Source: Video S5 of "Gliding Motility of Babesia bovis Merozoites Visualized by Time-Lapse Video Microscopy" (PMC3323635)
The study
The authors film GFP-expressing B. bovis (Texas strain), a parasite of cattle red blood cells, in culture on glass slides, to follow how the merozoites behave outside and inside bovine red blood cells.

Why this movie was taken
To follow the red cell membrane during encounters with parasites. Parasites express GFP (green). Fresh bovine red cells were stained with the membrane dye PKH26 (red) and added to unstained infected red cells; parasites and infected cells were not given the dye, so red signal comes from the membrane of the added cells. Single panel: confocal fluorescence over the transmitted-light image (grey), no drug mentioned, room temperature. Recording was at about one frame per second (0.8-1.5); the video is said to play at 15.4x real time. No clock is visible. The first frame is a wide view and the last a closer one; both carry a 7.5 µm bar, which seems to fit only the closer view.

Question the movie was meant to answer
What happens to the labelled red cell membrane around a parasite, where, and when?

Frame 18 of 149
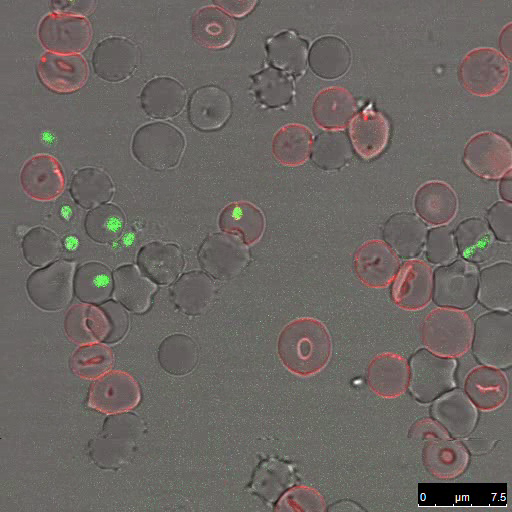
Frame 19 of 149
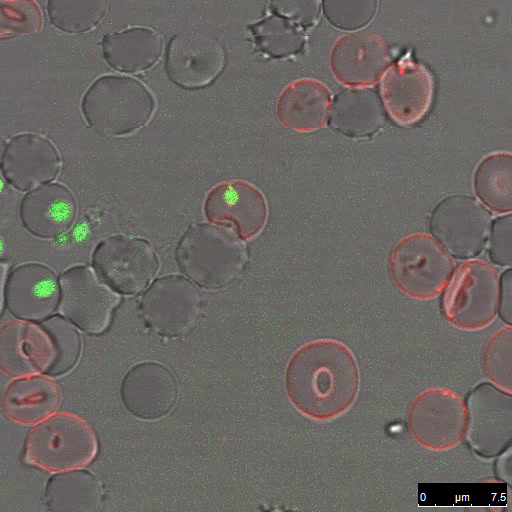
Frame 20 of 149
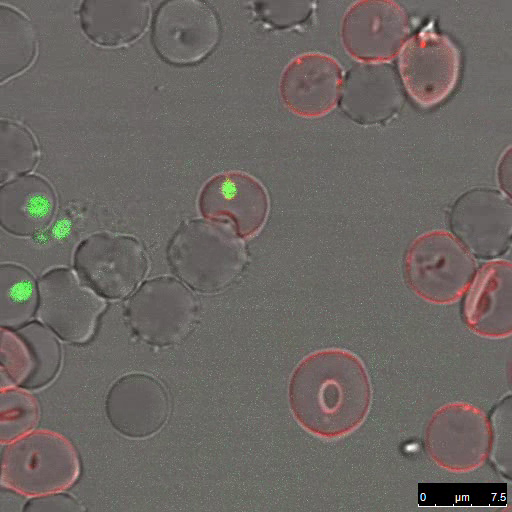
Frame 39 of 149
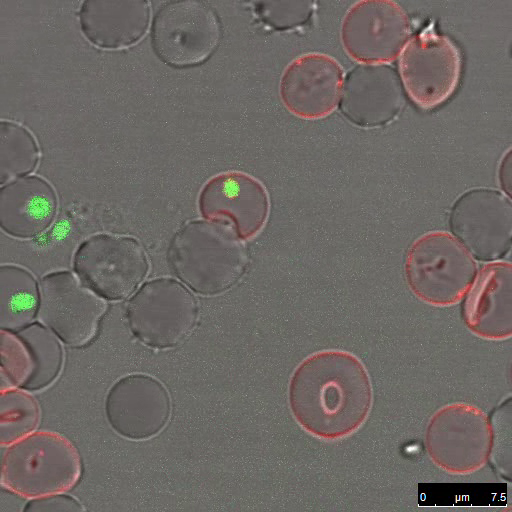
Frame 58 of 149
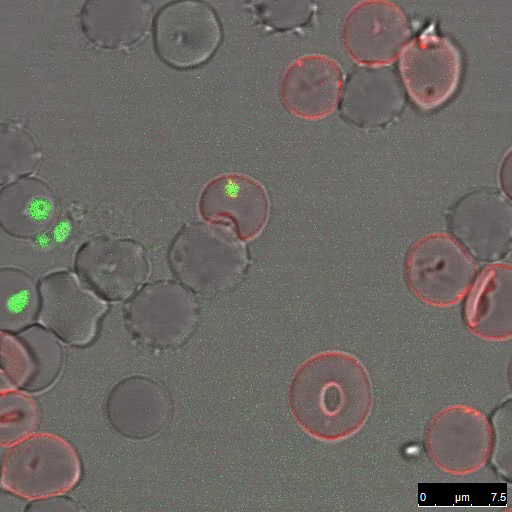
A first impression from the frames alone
A thin membrane tether outlasts closure of the rim by about 50 s. Frames: the rim rounds up at about 14-18, but a narrow tail of PKH26 with some GFP joins the parasite to it until about 66-70; the parasite shifts as the tail disappears and later moves deeper. Established: the vacuole must pinch off from the host surface at the end of invasion. Inference: closure of the surface and scission of the neck may be separate steps, with scission much slower than the roughly 10 s entry. GFP in the tail suggests part of the parasite extends into the neck, though overlap by blur is possible.

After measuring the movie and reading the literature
Entry neck may persist minutes after parasite entry
In one filmed invasion, the red-cell membrane pocket around a Babesia parasite stayed joined to, or pressed against, the cell surface for nearly three minutes after the surface had rounded up, and a thin dyed thread between them was clearly seen only for the last 15 to 20 seconds before it faded.

The tests that would settle this (a z-stack through the break, a tracer in the medium, many invasions) cannot be run on these files. What follows rests on one cell, with weaker support from a second.

After a Babesia bovis merozoite pushes into a red cell, the pocket of host membrane around it must come away from the surface. The first reader saw a thin dyed tail joining parasite to rim after the rim had closed, lasting about 50 s.

The link is real. In the dye signal, the best path from rim to parasite is over twice as bright as other directions until about frame 62, and averaged maps show a drop-shaped ring meeting the rim. Bleed-through cannot explain it: a parasite in an undyed cell gives almost no red. But for most of that time parasite and rim are one or two pixels apart, so neck and contact cannot be told apart, and the 'green in the tail' is the parasite's tapered end within blur distance. The clean evidence is short: as the parasite recedes, green in the gap falls to nothing while red remains, a red-only thread in frames 64-69. It then fades gradually, and a separate ring is seen from about frame 84.

The timing was wrong. Fig 5 shows this same cell with clock labels; matching its panels by eye gives about 3.1 s per frame, in line with the text's dot at about 300 s. The attachment outlasts rim rounding by about 165 s.

The best reading is late separation (70% for lasting attachment in this cell). True scission is 50%: one plane was filmed, GFP dims through frames 45-62, one measure rises again at 71-75, and the picture refocuses at 80-81. That no link returns after refocus favours a break. Cause, and whether the neck was open or closed, are untested; 'closure and scission are separate' holds only for visible rim shape versus dyed continuity.

In Video S3 a dyed hook still joins vacuole and rim when the film ends, about a minute after entry. So lasting attachment is seen in 2 of 2 invasions, its loss in 1 of 2.

The paper prints the neck in dye-only panels at 30 and 70 s and a free ring at 270 s, but its text speaks only of vacuole formation and breakdown. Sealing then fission is the accepted scheme in malaria, where detachment is called an open question; a review puts entry under a minute. What is left as new is a rough duration in one Babesia invasion.

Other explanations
1. Vacuole only pressed against the rim for most of frames 20-62. For: gap of 1-2 px is below resolution; S3 cannot exclude it either. Against: a discrete thread appears when the parasite recedes; dye-only panels at 30 and 70 s show a neck. 20-25% as the whole story.
2. Thread left the focal plane rather than broke. For: GFP dims from frame 45 to 62, the parasite moves sideways, and red fades gradually up to the refocus. Against: ring and rim are sharp and unlinked at frames 83-87. 35% for the timing of the break.
3. Sealed early, with a closed strand or hemifused stalk persisting as a tether. Nothing here separates it from an open neck; about as likely or likelier.
4. GFP bleed-through or compression colour. Against: undyed-cell parasite shows R-B of only 3-6; red persists where green is near zero. Under 5%.
5. Tapered parasite end only. Explains the green until about frame 62, not the red-only thread. 10%.

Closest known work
Nearest opened: PMC8206130, P. falciparum lattice light-sheet: twisting after internalization, sealing of the PVM 'followed by, what is thought to be, eventual fission'; how the vacuole detaches is left open. Same: sealing and fission treated as separate steps. Differs: species; no minutes-long dyed neck in the passages read; its tethers are inhibitor-induced. Left as new: a rough duration of attachment in one B. bovis invasion.
PMC3323635 (source, opened): same cell, neck printed but not discussed.
PMC7723409 (opened): sealing and scission end malaria invasion; cites Suss-Toby 1996 (fission pore, Toxoplasma) and Pavlou 2018 (twisting aids fission), which I could not open and which may time fission.
PMC6148197 (opened), B. divergens time-lapse: vacuole by invagination, then dissociation; no neck timing in passages read.
PMC4169498 (opened): review; entry including pinching off takes under a minute, so about 165 s would be slow.
PMC8379152 (opened), B. bovis: no membrane dye or neck in passages read.
PMC7566142 (opened): hypothetical plugged persistent duct in malaria.

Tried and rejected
Automatic rim finder: jumps at some frames (e.g. 71-75), so a fixed-row measure was used, though that one fades gradually and gives no sharp break. Bleed-through: rejected with an undyed-cell parasite. One frame per second: rejected by matching Fig 5. S4: no dye. Literature: 9 searches gave no paper timing a neck in Babesia.

